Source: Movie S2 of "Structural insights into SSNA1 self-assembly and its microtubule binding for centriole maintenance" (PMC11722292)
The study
The authors solve the structure of C. elegans SSNA-1, a small coiled-coil protein that assembles into fibrils and binds microtubules, and test what it does in the embryo. Here the whole ssna-1 open reading frame was deleted by CRISPR-Cas9 (null allele bs182).

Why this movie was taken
It is the deletion half of a pair, the other being wild type. It is a live spinning-disk confocal time-lapse of an early embryo, covering part of the 2-cell to 8-cell period. The embryo expresses GFP::histone (green, chromosomes), GFP::SPD-2 (also green, centrosomes) and mCherry::β-tubulin (red, microtubules); green and red together look yellow. One merged panel. The printed clock, read as min:s, runs from 00:00 to 43:00 over 44 frames, about 1 min per frame. No scale bar is visible in the frames supplied.

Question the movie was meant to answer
How do spindles, centrosomes and chromosomes behave during early divisions when SSNA-1 is absent?

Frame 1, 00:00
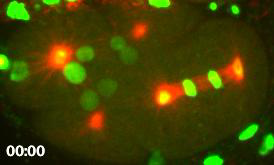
This is an early *C. elegans* embryo around the two- to four-cell transition. AB, the larger anterior blastomere, normally divides slightly before its sister P1. In each cell, two centrosomes should organise one bipolar spindle: SPD-2 recruits pericentriolar material, which nucleates microtubules, and the chromosomes split into two equal sets. With ssna-1 deleted, the movie tests whether centrosome number, spindle polarity and chromosome segregation hold up.

The two cells already differ. P1 (probably, from its later timing) is in anaphase on a bipolar spindle, with two compact histone plates separating between SPD-2-positive poles. Its outer pole is flattened into a disc, as the posterior centrosome commonly is in normal embryos at this stage.

AB has apparently just finished an abnormal mitosis. It contains three tubulin foci instead of two, and about six round, decondensed nuclei of unequal size and brightness, roughly two beside each focus. That is what a tripolar spindle would leave, because three plates strung between three poles would each send chromatids two ways; the mitosis itself came before filming. SPD-2 is strong in only one focus, so the others may be smaller centrosomes or out of focus. The bright histone bodies around the edge lie mostly outside the embryo.

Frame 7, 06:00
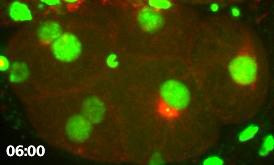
P1 completes a normal-looking mitosis, while AB's tripolar division becomes fixed in its daughters. P1's chromatids finish separating by about 01:00, the midzone microtubules fade, and each set decondenses into a single round nucleus, giving EMS and, at the posterior, P2. The asters shrink and SPD-2 contracts to small points, as pericentriolar material is normally shed at mitotic exit. P2's disc-shaped aster spreads across its nucleus and breaks up by 06:00, probably because cortical forces pull the ageing pericentriolar material apart; only one SPD-2 point is resolved there. EMS keeps one compact aster, in which two SPD-2 points begin to be resolved.

AB's three asters fade earlier, consistent with its lead. Faint tubulin-lined boundaries now separate the three nuclear groups, so AB has probably cleaved into three cells. Two still hold paired nuclei, unequal in the anterior one. The third pair now looks like one nucleus, through fusion or overlap. All the nuclei swell and probably import histone.

A compact, C-shaped histone body enters view at 01:00 and never decondenses. It is very probably the second polar body: the wild-type embryo carries a similar bright body between its AB daughters, and AB blastomeres normally engulf it, its chromosomes at first staying condensed (PMC11581207).

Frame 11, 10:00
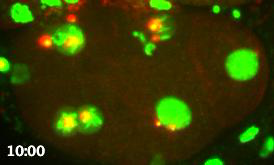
The three AB-derived cells enter mitosis together while EMS and P2 stay in interphase, so the AB-before-P1 timing survives AB's failed division. Centrosomes regain tubulin, and SPD-2 where it can be resolved, at 07:00 as the chromatin turns mottled, and from 08:00 the histone resolves into condensing threads.

The anterior cell is again abnormal: about four foci surround its paired nuclei by 08:00 to 09:00, where two are expected, and at least three remain visible. Excess centrosomes or split centrioles could explain this. The ventral pair has two main foci, so two nuclei may share one bipolar spindle. The third cell's nuclei reappear as a pair at 07:00, so the apparent single nucleus was overlap, not fusion. One of them loses its histone haze by 09:00, while the other still has some at 10:00, so envelopes in one cell can break down about a minute or more apart. Its chromosomes lie as rods around two unequal foci.

The third cell and the C-shaped body come to lie side by side. The body has been moving toward the posterior since 01:00, well before this mitosis, so the spindle need not be drawing it; a polar body carried by its surrounding cells explains it better.

EMS and P2 nuclei enlarge smoothly, and EMS's two SPD-2 points separate along its nucleus, as expected for a normal centrosome pair.

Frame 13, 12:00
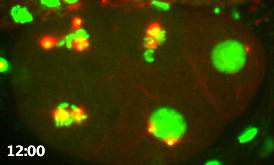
The three AB-derived cells move from prophase into prometaphase as their nuclear envelopes break down. The histone haze around the anterior and ventral chromosomes is gone by 11:00, as expected when free histone escapes from the nucleus. Microtubules can now reach the chromosomes, which gather between or around the centrosomes.

The anterior cell's two chromosome sets merge on a multipolar array. Three strong poles remain, with chromosomes clustered near one and strung toward another; a fourth pole is no longer distinct. The ventral sets, separate rods at 11:00, draw together around two foci by 12:00. This supports a shared spindle, although the poles have not moved apart and no plate has formed, unless the spindle is tilted. The third cell's stray rods are gathered in, but the C-shaped body stays just outside.

EMS remains in interphase or early prophase, its centrosomes enlarging and separating farther around the nucleus. The P2 nucleus shifts anteriorly, possibly pulled through its centrosomes, one of which is visible on its posterior side.

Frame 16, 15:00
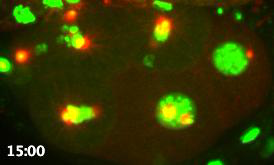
The AB-derived cells build spindles of different quality. In the anterior cell the three poles spread apart without forming a shared plate. Most chromosomes stay by the innermost pole, some lie scattered, and a small group trails toward the far anterior pole, separated by a gap by 15:00. Uneven attachments or pole pulling probably cause this, and aneuploidy is likely if it divides this way.

The ventral chromosomes lie as two adjacent blocks between two poles at 13:00, merge into one mass by 14:00, then stretch along the axis by 15:00. This strengthens the case for one shared spindle and may be early anaphase, though two clean sets are not resolved. The third cell's spindle looks short, with one strong pole and one faint, blurred pole. Tilt into the depth of the embryo probably explains this, because a wild-type AB daughter's spindle shows the same bright and faint ends. The C-shaped body dims without joining it, as it would on leaving the focal plane.

EMS enters prophase: its chromatin condenses into clumps while a round histone haze suggests an intact envelope. Its enlarged centrosomes now overlie the nucleus, so the centrosome–nucleus complex has probably rotated. P2 follows, its chromatin just becoming mottled and its visible centrosome growing, preserving the usual EMS-before-P2 order.

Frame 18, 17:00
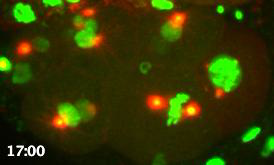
The AB-derived cells leave mitosis, most unevenly in the anterior cell, while EMS builds an orderly bipolar spindle. By 17:00 the AB-lineage chromosomes have decondensed into smooth, round nuclei. The ventral cell now has two nuclei with a centrosome beyond each, supporting the earlier anaphase reading. The posterior one is dim and its centrosome blurred, so the spindle is probably tilted and its short projected length says little about elongation. The third cell forms one clear nucleus beside its strong pole and a fainter, probably deeper one opposite. The anterior cell forms several unequal nuclei, including the small trailing group, so its scattered chromosomes were packaged where they lay. Up to four tubulin foci remain there. The former C-shaped body persists as a dim ring, in keeping with an engulfed polar body.

In EMS, the centrosomes reach opposite sides of the nucleus by 16:00. The histone haze then disappears and rod-like chromosomes gather into a slightly bent plate, nearing metaphase. P2 continues prophase, but its centrosome number is becoming abnormal: besides the main focus, now ventral, at least two weaker foci appear at other points on the nucleus by 17:00. A normal cell should have two, so rotation of one centrosome pair cannot explain this.

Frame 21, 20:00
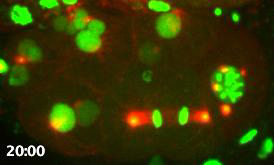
EMS completes a clean bipolar segregation, while P2 proves to carry too many centrosomes. EMS forms a tight metaphase plate at 18:00 and splits it by 19:00 into two even plates with no visible laggards. Its poles move apart along the anterior–posterior axis while chromosome-to-pole distance hardly shortens, so spindle elongation (anaphase B) does most of the work. Faint midzone microtubules remain between the plates.

P2 reaches late prophase, its chromatin condensing into separate rods within a round nuclear outline. Four tubulin foci already surround it at 18:00 and grow by 20:00, when at least three are SPD-2-positive and the fourth is weaker. In the wild-type embryo P2 has two at this stage. Surplus or split centrioles fit, and a multipolar spindle is likely.

The AB-derived nuclei swell as their asters fade, now in interphase. The nuclei of the anterior cluster remain unequal and closely packed. The ventral pair still overlaps, its dimmer member probably lying deeper. The third cell's faint second nucleus becomes clearer, with its own small focus.

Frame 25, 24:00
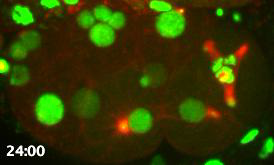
P2 builds the predicted multipolar spindle, while EMS completes a normal-looking division. P2's histone haze is gone by 21:00, consistent with envelope breakdown, and microtubules gather the loose rods into a compact mass by 22:00. The anterior SPD-2 focus becomes ringed by chromosomes, while the other three spread outward and stretch by 24:00. This suggests a four-pole spindle with one pole above or below the rest, probably pulled from the cortex. The chromosomes now form several blocks split by narrow gaps, perhaps early anaphase, and unequal segregation is likely.

EMS furrows from its ventral side from 21:00, and each plate decondenses into one round nucleus by 22:00, giving MS and, posteriorly, E. E's aster stretches away from its nucleus by 24:00, as pericentriolar material often does while being pulled apart.

The AB-derived nuclei keep swelling. The ventral pair separates by 22:00, and its nuclei differ by only about a tenth in diameter despite a several-fold difference in brightness, so depth rather than missegregation probably explains the dim one. The dim ring becomes a small, solid histone spot from 21:00. Engulfed polar bodies can do this when their membrane breaks down and histone disperses through the phagosome (PMC11581207), though refocusing would look similar.

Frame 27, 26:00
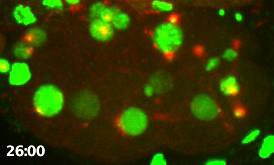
P2 carries its multipolar spindle through anaphase and divides its chromatin at least three ways. The tightly packed blocks separate by 25:00: a small mass goes to each of the two dorsal poles, while a much larger one stays with the remaining two poles, one of them overlying it. That uneven three-way split makes aneuploidy very likely. By 26:00 the stretched asters collapse to compact foci and the small masses blur and dim, suggesting mitotic exit and early decondensation, though defocus could contribute. No furrows are resolved yet.

The AB-derived cells begin the next cycle together, as their centrosomes regain SPD-2 and tubulin. In the third cell, chromatin becomes mottled while three or four foci appear around its large nucleus. The spindle that produced it seemed to have two poles, so it should have inherited material for only two; a compound strong pole, or centriole breakage or overduplication since then, could supply the rest. Two foci also brighten within the dorsal nuclear cluster.

E and MS remain in interphase, shedding pericentriolar material: E's aster disperses to a small point and MS's shrinks against its nucleus. Tubulin between them probably marks the midbody.

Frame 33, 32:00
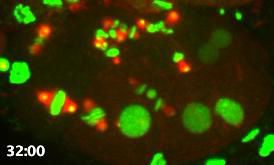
The AB descendants reach mitosis within minutes of each other, and each spindle's shape follows its pole number. The large third-cell nucleus breaks down by 29:00 among three main poles, with another SPD-2-like focus overlying its chromatin. The chromosomes split unevenly from 31:00, one mass following the ventral pole and the rest staying between two dorsal poles. In the dorsal cluster, about five foci hold scattered clumps with no common plate.

The two ventral nuclei each have two opposed centrosomes. One forms a tight metaphase plate by 32:00. The other lags by a minute or so, its chromosomes lying as loosely parallel bands between its poles as they congress, so excess centrosomes are not universal. At the far anterior, two nuclei with one focus each apparently pool onto one short spindle carrying little chromatin.

The faint second nucleus forms a thin plate at 31:00 and splits it between two poles by 32:00. It is the sister of the many-poled third-cell nucleus, so one division has yielded daughters with different pole numbers. The round body, probably the polar body, overlies the gap between the separating plates and takes no part.

P2's chromatin becomes two small, dim nuclei and one large indented one, confirming the unequal three-way split. MS and E remain in interphase.

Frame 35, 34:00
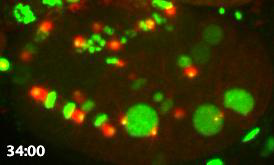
The two ventral AB descendants segregate their chromosomes cleanly, showing that cells lacking SSNA-1 can still run anaphase when they have two poles. The more anterior one holds a tight metaphase plate as its spindle lengthens at 33:00, then splits it into two even plates by 34:00. Its neighbour gathers into one compact plate at 33:00 and divides by 34:00.

The far-anterior spindle also pulls its small chromatin load two ways. In the dorsal cluster, about seven chromosomes form an open ring at 34:00 between two poles but nearer the anterior one. A plate shared by those two poles should be seen edge-on, so this is more likely chromosomes caught among several poles, while other clumps stay with separate poles. The third cell's ventral mass rounds and dims, suggesting telophase, while its dorsal chromatin splits into unequal pieces. The faint cell's plates part and blur, leaving the round body between them, though a focus shift may contribute.

MS matures first, with two SPD-2 foci enlarging on opposite sides of its nucleus, whose chromatin is only starting to turn granular. E's smaller foci remain close together.

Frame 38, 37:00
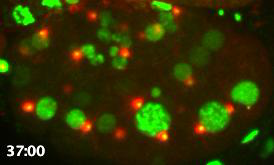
The AB descendants leave mitosis, and their nuclei record how well each spindle segregated its chromosomes. The two ventral divisions leave compact plates that round into single nuclei by 37:00, although one daughter set fades, probably out of focus. In the dorsal cluster, the ring of chromosomes collapses mostly toward its anterior pole by 35:00, with only small pieces near the opposite pole. These then decondense into several unequal little nuclei, as scattered chromosomes can when enclosed separately, and no two even sets emerge. The far-anterior pair lies close together, each set beside its own focus and one of them dimmer, so the short spindle may be tilted and its segregation cannot yet be judged.

MS enters prophase, its chromatin condensing into clumps as its centrosomes recruit more SPD-2 and tubulin. E follows: its centrosomes move to opposite sides of the nucleus and its chromatin becomes granular by 37:00. Both have two visible centrosomes, predicting bipolar spindles. P2's large nucleus rounds out but remains smooth, still in interphase.

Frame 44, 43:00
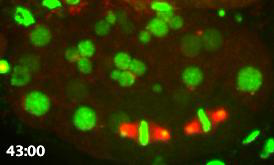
MS and E bear out the prediction made from their centrosome number: each builds a bipolar spindle and brings its chromosomes into a single tight plate. MS condenses through 39:00, then its centrosomes swing from an oblique axis toward the anterior–posterior axis by 40:00 as its nuclear outline disappears, consistent with rotation and envelope breakdown. Its loose rods draw together by 41:00 and straighten into a plate by 43:00. E runs about a minute behind, still scattered at 41:00 but aligned at 43:00, with no obvious stragglers in either cell. So chromosome capture and congression can work without SSNA-1 when there are two poles; the recording ends before anaphase tests segregation.

The AB descendants return to interphase, losing pericentriolar material as their nuclei swell. The ventral nuclei stay single and round. The far-anterior pair also separates into two single round nuclei, so even that pooled spindle with two poles divided its chromatin into two. The dorsal groups remain clusters of about three and four unequal nuclei, each around a fading focus, and the third cell's dorsal chromatin makes another such cluster, so scattered chromatin has not reunited. P2's large posterior nucleus stays smooth, with only tiny SPD-2 points beside it, still in interphase.

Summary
Each cycle, the embryo's cells mature their centrosomes by loading SPD-2 and tubulin, build a spindle after nuclear envelope breakdown, then shed that material as nuclei reform. Here, spindle quality followed pole number. AB began with three tubulin foci and about six nuclei, probably after a tripolar division before filming. Its descendants entered mitosis from 07:00–08:00; the anterior cell built a multipolar array (12:00–15:00), and unequal nuclei formed by 17:00. P1 divided in two by about 01:00. Its daughter EMS did the same by 19:00–20:00, giving MS and E, but P2 showed at least three foci at 17:00 and four from 18:00, and split its chromatin at least three ways by 25:00–26:00. In the next AB-lineage mitoses (28:00–37:00), two ventral cells with two poles segregated evenly, while dorsal cells with extra poles scattered their chromosomes into small nuclei. MS and E held tight metaphase plates at 43:00. Even badly partitioned cells kept cycling, and AB-before-EMS-before-P2 timing persisted. The C-shaped histone body is very probably the second polar body, since the wild-type embryo has one too, and is not evidence of missegregation.

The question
The movie answers it partly. Without SSNA-1, if the genotype match is right, some cells carry surplus centrosome-like foci, build multipolar spindles and partition chromosomes unequally. This is clearest in P2 (17:00–26:00) and also seen in the AB lineage (00:00, 12:00, 32:00). Other cells keep two poles and congress or segregate normally (EMS, 20:00; ventral AB descendants, 34:00; MS and E, 43:00), so the defect is variable and chromosome movement itself can work. In the paired wild-type movie every spindle that can be followed over the same divisions has two poles. The frames cannot show how the extra foci arise. A separate study of the same deletion found that existing centrioles break, without ruling out some reduplication; it saw multipolar spindles in about 90% of embryos, nearly all after the two-cell stage and mostly with three poles (PMC12141670). AB's apparent tripolar division is therefore unusually early, and P2's four poles are the rarer kind. This is one embryo, membranes are unmarked, and cause requires more embryos and rescue.

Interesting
First, divisions with two apparent poles produced sisters with different outcomes: P1 gave EMS with two foci and P2 with four, and the third AB-derived cell gave one daughter with three or four and one with two. Chance breakage of a centriole at one pole would do this, and the defect showed no lineage bias elsewhere (PMC12141670), but centriole age could still matter. I am confident of the difference in the P1 daughters, less so in the second case, and not of the cause. SAS-4 photoconverted to mark age could trace each focus across many embryos.

Second, multipolar cells reached anaphase without obvious arrest. P2 took about four minutes from envelope breakdown to separated chromatin (21:00–25:00), the same as bipolar P2 in the wild-type movie. The two recordings run at different paces (EMS follows P1 by about 19 minutes here and 25 in wild type), so a delay of about a minute could be hidden. Either the kinetochores are attached well enough to satisfy the checkpoint, or the checkpoint is too weak to act; the second is less expected in P2, because germline precursors have the stronger checkpoint (PMC13104992). Confidence is moderate. Temperature-matched timing, with and without MDF-1 or MDF-2, would separate these.

Third, two ventral nuclei apparently shared one spindle (12:00–17:00), gave two nuclei of similar size, and these each built two poles and divided evenly (32:00–34:00). Pooling poles and chromosomes may partly restore bipolarity, but the ploidy could still be wrong. Confidence is low to moderate; three-dimensional imaging with membrane and kinetochore markers would test it.

